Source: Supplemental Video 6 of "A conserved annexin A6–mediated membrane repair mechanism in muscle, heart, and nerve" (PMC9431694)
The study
The authors made Anxa6gfp mice, in which the Anxa6 gene itself encodes annexin A6 with a GFP tag. They injure the membranes of isolated muscle fibres, cardiomyocytes and neurons with a laser, and also test purified recombinant annexin A6 added outside the cells.

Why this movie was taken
It belongs to the severe neuronal injury assay, in which the laser is used to cut fully through a neuronal process rather than nick it. The cells are live cultured mixed cortical and hippocampal neurons from Anxa6gfp mouse embryos (about day 15.5-16.5), in Ringer's buffer with 1 mM calcium. Red is the added recombinant annexin A6-tdTomato; blue is wheat germ agglutinin (WGA), which labels the neuron membrane; green would be the neurons' own annexin A6-GFP. Single merged view, 11 frames, 512 x 512 pixels. The text gives a first image 4 s after the cut and imaging to 60 s; whether a pre-cut frame is included is not stated. No clock or scale bar is visible.

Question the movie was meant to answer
Does the distribution of the added protein change after a neuronal process is cut, and if so where and when?

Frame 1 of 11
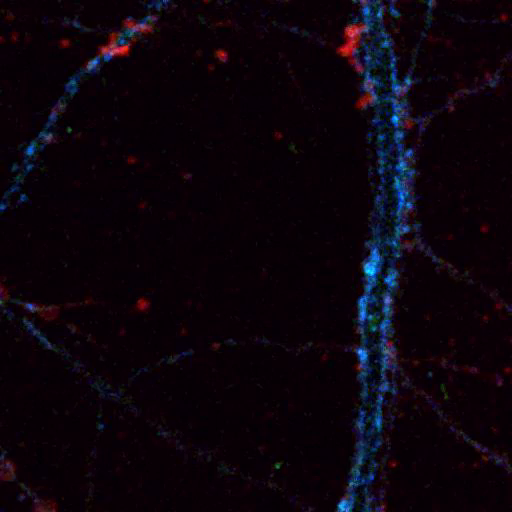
A thick neuronal process, probably a large dendrite, runs through a mesh of finer neurites, and its plasma membrane is all that separates cytosol at roughly 100 nM calcium from the 1 mM calcium bath. WGA binds the sugars on surface glycoproteins, so it outlines the process as two beaded edges around a dimmer core. Annexin A6 is a soluble protein that, as known from other work, binds negatively charged phospholipids such as phosphatidylserine when calcium is high. Healthy cells keep phosphatidylserine on the inner leaflet, so annexin A6-tdTomato added outside has calcium but little lipid to hold. A full cut should expose that lipid at the torn ends, and the experiment asks whether the added protein gathers there.

The process still looks continuous, with no gap or severed end, so this is probably a pre-cut image, though the source does not say so. The recombinant protein leaves most of the membrane unlabelled but already sits in clumps on parts of the thick process and a neighbouring neurite, and in scattered spots between cells. These may be debris, already damaged membrane or protein aggregates, and they form the baseline for judging new binding. The neurons' own annexin A6-GFP is faint, with no obvious concentration at an injury.

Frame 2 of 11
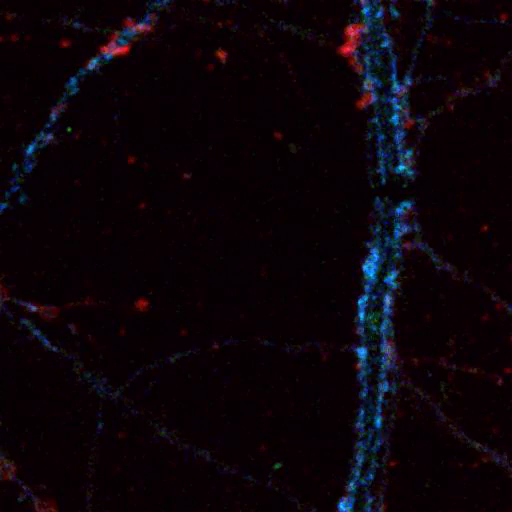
The laser has severed the process. A narrow gap free of WGA now crosses its full width, interrupting both membrane edges and the core between them, so frame 1 was indeed pre-cut. The laser can also bleach dye, so the dark band alone does not prove the cut is complete.

Both stumps should now be open to the bath, with calcium rushing in and inner-leaflet phosphatidylserine exposed at the torn rims. Even so, annexin A6-tdTomato has not gathered at either end: its clumps sit where they did before the cut, and the rims carry mainly WGA. If this is the 4 s image, binding may need more time for protein to diffuse in and build up, or for more lipid to become exposed. The neuron's own annexin A6-GFP shows no clear cap either.

The stumps still face each other in line with little retraction, probably held by adhesion and their remaining cytoskeleton.

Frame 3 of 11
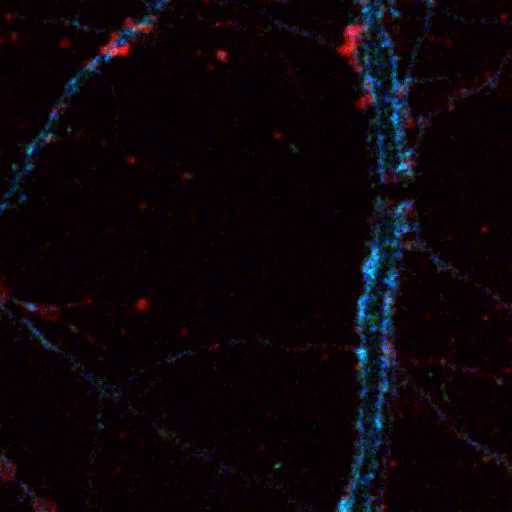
Added annexin A6 is starting to bind both cut ends. A faint annexin A6-tdTomato patch spans the core of each stump just behind the gap, where the previous frame showed almost none. It is more compact on one side and more diffuse along the facing rim, but similar in strength: signal in each core has roughly tripled above background, while the older clumps and scattered spots rise only about a tenth. The gain is therefore local, though still dim enough that later frames must confirm it.

The position across the open mouths fits protein from the bath meeting phosphatidylserine on torn membrane and on internal vesicles, with millimolar calcium bridging the two. Passive trapping in leaked cytoplasm could look similar at this stage.

The gap stays about half a process diameter wide and has not refilled with WGA, which favours a real cut, although unrecovered bleaching is not excluded. The stumps have not visibly retracted, and the neuron's own annexin A6-GFP still forms no distinct cap.

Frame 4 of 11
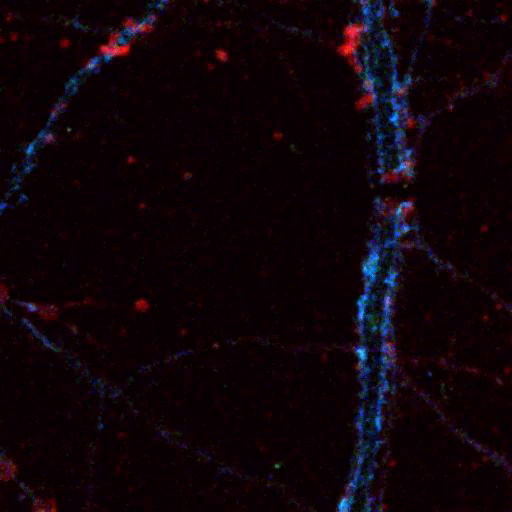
Annexin A6-tdTomato is now clearly binding both cut ends, which confirms the early signal in the last frame. On one stump the faint patch has become a distinct band across the open mouth. On the other, the added protein lines the torn rim and fills a pocket beside a WGA-rich fold at its corner. The signal at each end has roughly tripled, while older clumps brighten by less than a tenth, so nearly all the gain is local to the injury.

Binding confined to the ends, with the intact shaft nearly bare, fits calcium-dependent capture on newly exposed phosphatidylserine. Continued growth suggests that protein is still arriving, that more lipid is becoming accessible, or both. Trapping in leaked cytoplasm is less likely but not excluded.

The gap stays open, so this is accumulation at the stumps, not proof of sealing. The neuron's own annexin A6-GFP forms no clear cap. Its signal drops by about a fifth along the shaft and equally on the uncut neighbour, while WGA holds steady, so this is a change across the whole GFP signal and gives no evidence of leakage from the cut cell.

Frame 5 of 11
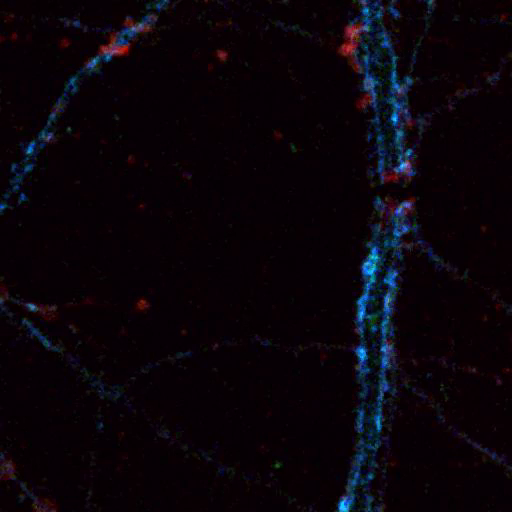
Annexin A6 is still loading onto the cut ends, although the image hides it. All tdTomato signal drops by about a third this time, in the old clumps, the scattered spots and even the empty background, so protein is not leaving the membrane. WGA stays as bright and sharp as before and the spots keep their size, which argues for a dip in tdTomato excitation or display rather than a focus shift. The ends lose clearly less than the deposits do, so measured against those deposits each cap has grown by roughly a fifth to two fifths.

The core band on one stump and the core patch and corner pocket on the other all share in this relative gain. The binding seen in the last frame therefore continues on both sides, as expected if bath protein keeps reaching exposed phosphatidylserine. The pocket beside the fold looks poorer in annexin A6 and richer in WGA mainly because only the tdTomato signal fell, so it gives no sign that the torn membrane is curling.

The gap remains open and neither stump has clearly retracted, so there is still no evidence of sealing. The neuron's own annexin A6-GFP forms no distinct cap.

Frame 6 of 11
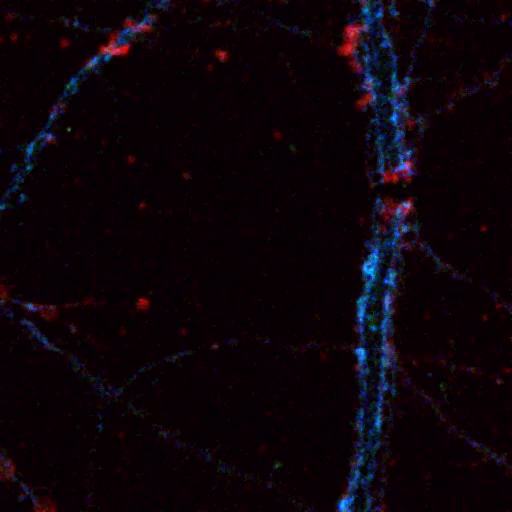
Annexin A6 keeps building up at both cut ends, but by less than the brighter image suggests. The tdTomato band on one stump now reaches across the mouth to the WGA-rich fold at its corner. On the other, a broad patch fills the core just behind the rim, with stronger signal on the corner fold.

The old clumps and scattered spots recover by about a third and the empty background rises with them, while WGA is unchanged, so most of the jump is the tdTomato signal returning after its dip. Because bleaching would not reverse, bleaching was not the cause of that dip. Relative to the distant deposits, the stumps gain roughly a tenth to a sixth, and on both sides equally. That is a steady continuation of binding, probably as protein reaches more exposed phosphatidylserine on torn and internal membranes. Annexin A6 can also self-interact in vitro, and this has been proposed to contribute to repair caps [PMC9800579], which might help hold it there.

The shaft and the older clumps show no comparable gain, so binding remains local. The gap persists without clear retraction, and the neuron's own annexin A6-GFP still forms no distinct cap, leaving sealing untested.

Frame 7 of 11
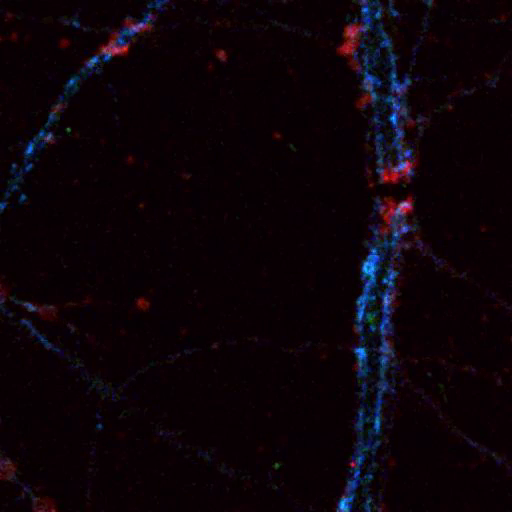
Annexin A6 is still accumulating at both cut ends, and this interval is clean evidence that the gain is local. The tdTomato signal rises by about half at each stump, while most old clumps and scattered spots dim and the empty background is unchanged, so a general rise in signal cannot explain it. The two ends load in step, as they have since binding began.

They differ in depth. On one stump the band across the mouth becomes fuller and more continuous with its corner fold. On the other, annexin A6 now also fills a column reaching about three quarters of a process diameter behind the rim, nearly twice as deep as before, as expected if protein enters the open end and binds internal membranes as well as the torn edge. The deeper sites probably fill later because protein and calcium must first get past the mouth. A faint trace also appears along the outer flank of the first stump, perhaps on damaged membrane or a thin neighbouring neurite.

The gap itself stays free of annexin A6 and WGA, so the protein is capping each stump separately rather than bridging them. The neuron's own annexin A6-GFP still forms no clear cap, and sealing remains untested.

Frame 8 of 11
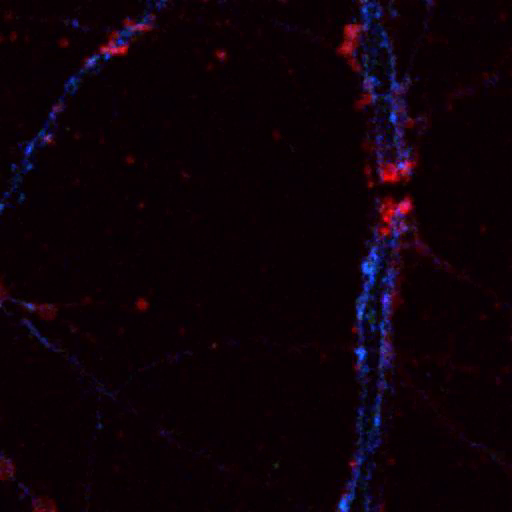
Annexin A6 continues to load onto both stumps, now as dense caps, and begins to appear outside them. The tdTomato signal rises by nearly half at each end, while the older clumps brighten by less than a tenth, so the gain is local. The band across one mouth thickens back into the core. On the other stump the column behind the rim resolves into bright spots, and the corner fold, previously rich in WGA, is now dominated by annexin A6. Discrete spots suggest binding to torn membrane folds or internal vesicles rather than protein diffusing freely in leaked cytoplasm.

The flank trace beside the first stump doubles. A weaker band also runs along the margin of the other shaft for about three process diameters from the cut and onto the first stretch of the fine neurite branching there. The membrane near the tear may be exposing lipid, or protein may be spreading outward from the cap; collateral laser damage is also possible.

Annexin A6-GFP halves everywhere, on the uncut neighbour too, so this is not leakage from the cut cell. WGA behaves differently: it falls by about a fifth on the stumps but not on the nearest uncut process. Since another uncut neurite also loses some, this is not clear evidence of membrane shedding. The gap remains open, with the stumps capped separately.

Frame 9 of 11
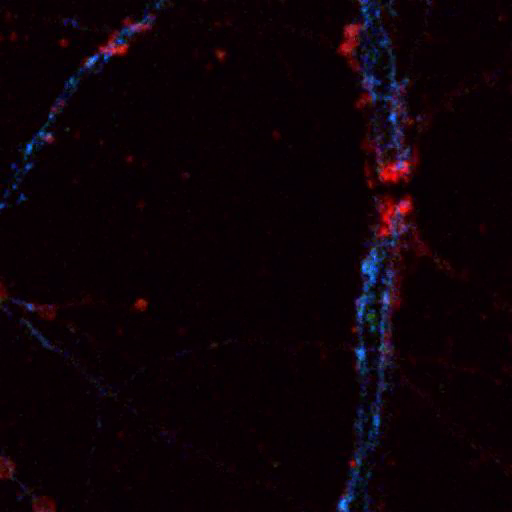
Annexin A6 has nearly filled the torn rims, and loading now shifts to the membrane behind them. The tdTomato signal at the rims rises by only about a tenth or less in total, while the zone just behind gains a quarter or more on both stumps. On one stump the band now merges with its corner fold into a single dense cap across most of the mouth. On the other, the separate spots join into a more continuous column, only slightly deeper than before. The older clumps stay level, so a general rise in signal is unlikely. The accessible phosphatidylserine at the tear is probably close to occupied, with binding now spreading to sites farther in. That blending makes the spots weaker evidence for individual vesicles.

The band along the shaft margin also strengthens a little, so labelling is still creeping outward from the caps. WGA keeps fading on both stumps, faster than on the nearest uncut process, perhaps from bleaching with a slow focus change or from membrane loss; these cannot be separated here.

The neuron's own annexin A6-GFP partly recovers along the shaft and on the uncut neighbour alike, so this is not an injury response. The recovery means bleaching alone cannot explain the earlier fading. The gap remains open, and sealing is still untested.

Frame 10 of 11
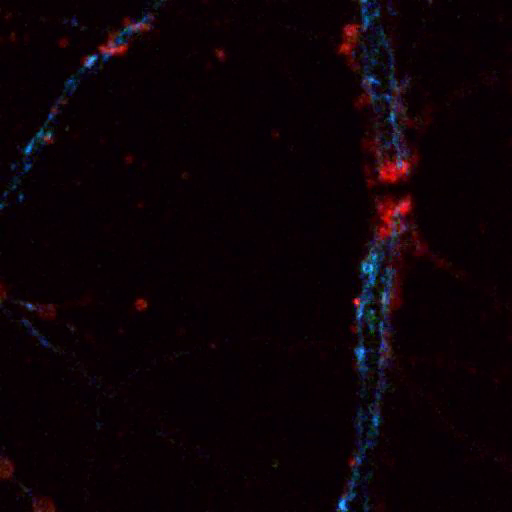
Annexin A6 binding at the torn rims has reached a plateau, while labelling behind them still grows. The tdTomato signal at both rims is unchanged within a few per cent, and the older clumps dim slightly. The zone behind each rim gains about a tenth, on both stumps, and the band along the shaft margin brightens out to about three process diameters from the cut. The phosphatidylserine at the tear is probably close to fully occupied, with protein now reaching membrane farther back. Clipping is an unlikely cause of the plateau, because the number of very bright points in the caps falls rather than piling up.

A compact annexin A6 spot brightens sharply on the opposite flank of that shaft, well behind the cut, where there was only a faint trace before. It could be a small secondary lesion, an exposed-lipid bleb or a drifting aggregate, and one interval cannot separate these.

WGA continues to fade, more on the stumps than on the nearest uncut process but also on other uncut neurites, so it cannot be read as membrane lost from the cut. Annexin A6-GFP rises slightly on both the cut shaft and the uncut neighbour and forms no cap, so it is not an injury response. The gap stays open.

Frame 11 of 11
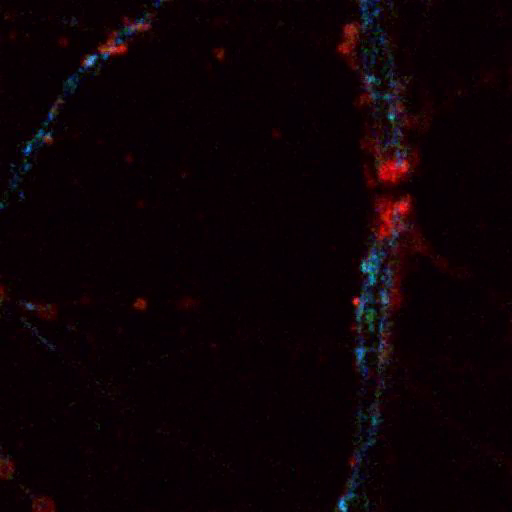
Annexin A6 binding at the torn ends has settled: total tdTomato signal on each stump rises by only a few per cent, the rims are flat, and both caps hold their place. The small remaining gain lies behind one rim, so the plateau is firm at the tear and nearly reached deeper in. The older clumps still dim slightly, so some slow loading could be masked by bleaching or focus. Protein that stays this concentrated beside an open bath is probably held on exposed phosphatidylserine, although exchange with free protein would look the same.

The band along the shaft margin persists without clearly lengthening. The compact spot on the opposite flank remains in place, so it is attached rather than drifting; a small lesion or a stuck aggregate both remain possible. A faint haze enters the gap, but a dark line still separates the stumps, which have moved apart by less than a tenth of a process diameter each. WGA is now down to about a third of its early level near the cut, and some uncut neurites have lost nearly as much, so its loss does not report the injury. The neuron's own annexin A6-GFP still forms no distinct cap.

Overall, the added protein does redistribute: it appears at the torn ends soon after the cut, builds over several frames, extends a short way behind them and then levels off. Whether these caps seal the membrane is not shown.

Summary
Cutting a neuronal process lets calcium in and should expose inner-leaflet phosphatidylserine, which annexin A6 is known to bind when calcium is high. Before the cut (frame 1), added annexin A6-tdTomato labels only scattered deposits. The laser opens a WGA-free gap by frame 2, about half a process diameter wide, without clear annexin A6 at the ends. Faint patches appear on both ends in frame 3 and are clear in frame 4. All tdTomato signal dips in frame 5 and recovers in frame 6, empty background included; relative to distant deposits the ends gain throughout. Both stumps load in step, pass half their final signal in frame 7, fill at the rims by frame 9, and gain slowly behind them to frame 11. If frame 2 is the 4 s image and frames are evenly spaced to 60 s, binding is first clear near 10-16 s, half complete near 35 s and level at the rims near 48 s; these times are estimates. The gap persists, neither stump clearly retracts, and neither sealing nor survival was measured.

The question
Yes: this movie clearly answers where the added protein goes, and answers when in order but not in measured seconds. Annexin A6-tdTomato gathers on both faces of the cut and a short way into each stump, leaving the gap essentially unfilled, with weaker label along the shaft margin. Frames 1-2 give the baseline, frame 3 the first signal, frame 4 clear binding, frame 7 strong evidence for a local gain, and frames 9-11 the plateau at the rims. Exposed phosphatidylserine is the likely target, but the lipid is not labelled. This is one process, without a control protein such as free tdTomato, so trapping is not excluded and repair is untested.

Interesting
1. The stumps load at the same rate but in different shapes: one forms a compact cap, the other adds a deeper column, mostly in frames 7-9, plus a corner fold. Matching rates suggest supply from the bath sets the pace, while torn-membrane geometry sets the shape; both are guesses. Test: z-stacks with calcium and phosphatidylserine sensors, varying the added protein's concentration.

2. The neuron's own annexin A6-GFP forms no distinct cap here, yet in the paper's other neuron movie (Supplemental Video 3) a bright GFP cap is present in the first image after injury, and the group reports that added and endogenous annexin A6 colocalise at neuronal injuries [PMC12103342]. Cytosolic loss through a full cut, low expression or competition from the added protein could explain it. The GFP signal also largely follows WGA and fluctuates across the whole field, so some may be crosstalk; confidence is low to moderate. Test: GFP alone with higher sensitivity, with and without added protein, after nicks and cuts.

3. Annexin A6 also spreads along the shaft margin for about three process diameters and onto a fine neurite beside the cut (frames 7-11). A similar late spread along the surface is seen in the paper's muscle movie (Supplemental Video 4). Lipid exposure may extend beyond the tear, but focus drift and laser damage compete; confidence is low to moderate. Test: non-cutting laser controls, a calcium-binding mutant and a phosphatidylserine probe such as lactadherin C2.

